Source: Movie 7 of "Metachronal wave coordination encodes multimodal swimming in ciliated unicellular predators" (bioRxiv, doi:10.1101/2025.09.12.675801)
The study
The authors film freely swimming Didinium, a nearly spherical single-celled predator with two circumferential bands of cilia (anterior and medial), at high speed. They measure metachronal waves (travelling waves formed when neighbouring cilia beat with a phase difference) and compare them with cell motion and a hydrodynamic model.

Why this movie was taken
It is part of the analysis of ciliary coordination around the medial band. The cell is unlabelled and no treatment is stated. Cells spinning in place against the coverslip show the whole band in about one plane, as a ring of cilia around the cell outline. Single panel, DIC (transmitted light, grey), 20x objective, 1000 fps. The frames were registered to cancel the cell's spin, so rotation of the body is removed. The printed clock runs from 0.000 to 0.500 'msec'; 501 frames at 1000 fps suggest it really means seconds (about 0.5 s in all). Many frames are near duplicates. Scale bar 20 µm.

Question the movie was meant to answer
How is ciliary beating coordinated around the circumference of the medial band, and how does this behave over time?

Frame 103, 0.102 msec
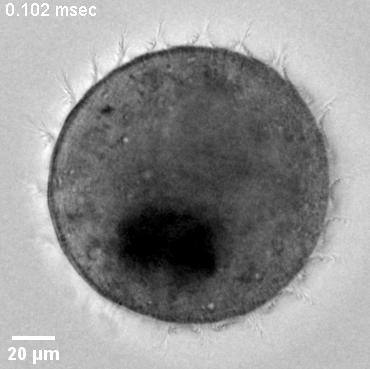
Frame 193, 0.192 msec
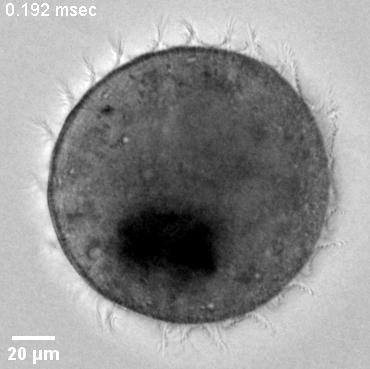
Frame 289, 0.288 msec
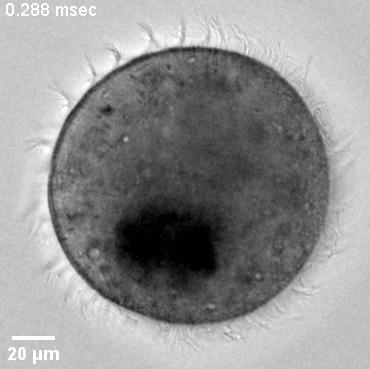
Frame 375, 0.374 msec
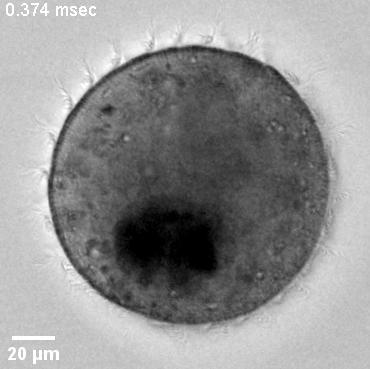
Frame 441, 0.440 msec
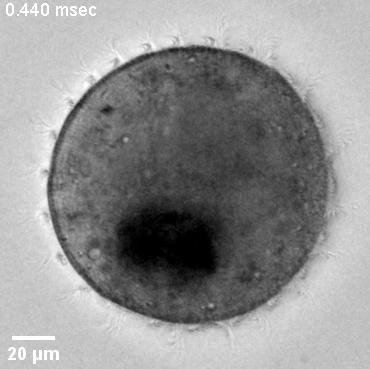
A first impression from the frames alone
Partial, reversible stall of the metachronal wave while one arc keeps beating in the same cell. Seen in frames: at the sampled site, regular beat streaks stop after about frame 241 and a distinct upright sweep returns near frame 333. In between, the margin there shows an irregular fringe of extended filaments, with similar fringes on the left and right flanks around frames 258-301. Crests on the clear arc keep advancing throughout. Established knowledge: a ciliate's membrane is expected to be nearly isopotential, so a purely electrical signal should reach all cilia almost together. Inference: the spared arc points to regional differences in ciliary sensitivity, local calcium, or a local mechanical load. One cell thus holds running and arrested states side by side without a visible reversal.

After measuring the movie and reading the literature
Most of a ciliary ring briefly loses rhythm
In one spinning Didinium, about two thirds of the ring of cilia loses its travelling wave for roughly a tenth of a second and recovers while one arc keeps beating, which the source paper already reports; in this single event the beat also slows before it is lost, and the surviving arc itself slows and then speeds up.

Limits first: this is one event in one cell, the cause is untested, and the authors' other five events are not available as movies.

Didinium swims with rings of cilia whose beats form a travelling wave. Here a cell spins against glass with its spin removed, so the wave can be followed around the ring. The first reader saw it stall over about two thirds of the ring while one arc kept going. That is correct. Before the event 12 of 12 arcs repeat after 32 ms (correlation 0.71-0.89). In frames 255-310 seven of 12 fall to about zero, while the two arcs at the upper left hold 0.63 and 0.71; all 12 recover. No frames are duplicated and residual rotation is 0.25 deg or less. Rhythm is lost while cilia are still plainly visible; focus changes mainly afterwards.

Three details need correcting. The cilia are not frozen: they fan out and move slowly and irregularly. Whether each keeps some beat of its own is open, because the Movie 5 control failed. The event is not sudden: at the upper right the period grows from 32 to 55 ms over some 200 ms before rhythm goes, and failure spreads from a discontinuity near 115 deg present from the first frame. And the 'spared' arc is not untouched: 7 of 7 sectors slow from 30-31 ms to 35-40 ms, then run faster than baseline. In the four well-measured sectors the swing is 8-14 ms, against 3.4-5.9 ms in all 24 sectors of Movie 4, which has no stall. Against a single cell-wide signal, the slowing starts between frames 209 and 233, earliest near the failing edge. Short backward crest drift occurs but does not prove a reversed stroke.

Neither comparable movie (0 of 2) shows a stall.

The finding is the authors' own. The legend describes it, Fig. 3D.b appears to show this cell, and S4 quantifies six events covering 6-72% of the ring. They note recurrence at the same region and suggest local ion channels or scaffolds, close to the reader's inference, which stays untested.

What I did not find in the text or in the figures opened (1-5, S2-S6) is beat period over time: slowing before failure, and slow-then-fast beating in the surviving arc. It could be an incomplete form of the halt-and-reverse response seen in swimming cells; in Paramecium, depolarisation slows swimming before it reverses cilia. Spread by local coupling, or mechanical load, would also fit. It is a modest lead, testable on the authors' other five events.

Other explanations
1. Tilt or focus hides normal beating (0.05 as the whole cause). For: interior texture correlation falls from 0.96 to 0.61, lowest at about frames 310-370, and ciliary contrast falls on the right after about frame 290. Against: rhythm is lost by about frame 240 with contrast undiminished; affected cilia are resolved; rhythm is already returning while focus is worst.
2. Cilia keep a normal beat rate but fall out of phase (0.15). For: they still move, and short-lag decorrelation is only moderately slower. Against: period lengthens before loss and crest lines become nearly stationary. The control that would settle it, a band that is uncoordinated yet beating, failed: the Movie 5 measurement read a mostly rhythmic ~41 ms, probably the medial-band shadow.
3. Local mechanical load or contact with glass (0.2). Nothing touches the margin in view; contact above or below cannot be excluded.
4. Loss of synchrony spreading through hydrodynamic or other local coupling (0.25). For: staggered failure, and onset in the surviving arc earliest at its 255-285 deg edge. Against: slowing appears across about 105 deg within 24 frames, whereas a crest moving at about 450 deg/s would need about 230 ms and runs the other way. This rules out transport by the wave crests, not faster coupling.
5. Registration slip: rejected.

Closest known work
- Nearest: source preprint 10.1101/2025.09.12.675801 (opened). Same movie, same claim, including the spared arc and intracellular causes. Left as new: only the time course of local beat period in this one event.
- PMC9946239, Paramecium action-potential model (opened, passages read): calls the cell isopotential, yet posterior cilia revert later than anterior ones after stimulation (9 cells). Same: regional differences under one membrane potential. Differs: stimulated reversal, flow measurement, no metachronal ring.
- PMC4588038, Paramecium cilia review (opened, passages read): depolarisation slows swimming and stronger depolarisation reverses cilia; hyperpolarisation speeds swimming. Differs: no regional wave measurement.
- PMC7017328, Stentor regeneration (opened, passages read): body cilia beat intermittently and metachronal waves come and go. Differs: regeneration, another organism.
- PMC6097603, phase defects in chains of model cilia: listed by search, not opened.

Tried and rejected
- Wavelet peak frequency jumped to the second harmonic in many arcs and was replaced by pattern autocorrelation.
- Cell spin from background shading: too weak, not used.
- Movie 5 as an 'uncoordinated but beating' control: failed.
- Periods in fully affected arcs (peak height below 0.3) are not treated as real.
- Periods of 55-59 ms in rhythmic arcs are double-period picks; later searches were limited to 22-50 ms.
- Sectors 180-210 and 270-285 deg are only 48-67% valid in the event; the 22.8 ms minimum at 195 deg is not relied on.
- Complete arrest of cilia: not supported.
- Simultaneous slowing as proof of a cell-wide signal: withdrawn after a check showed onsets spread over frames 209-233.

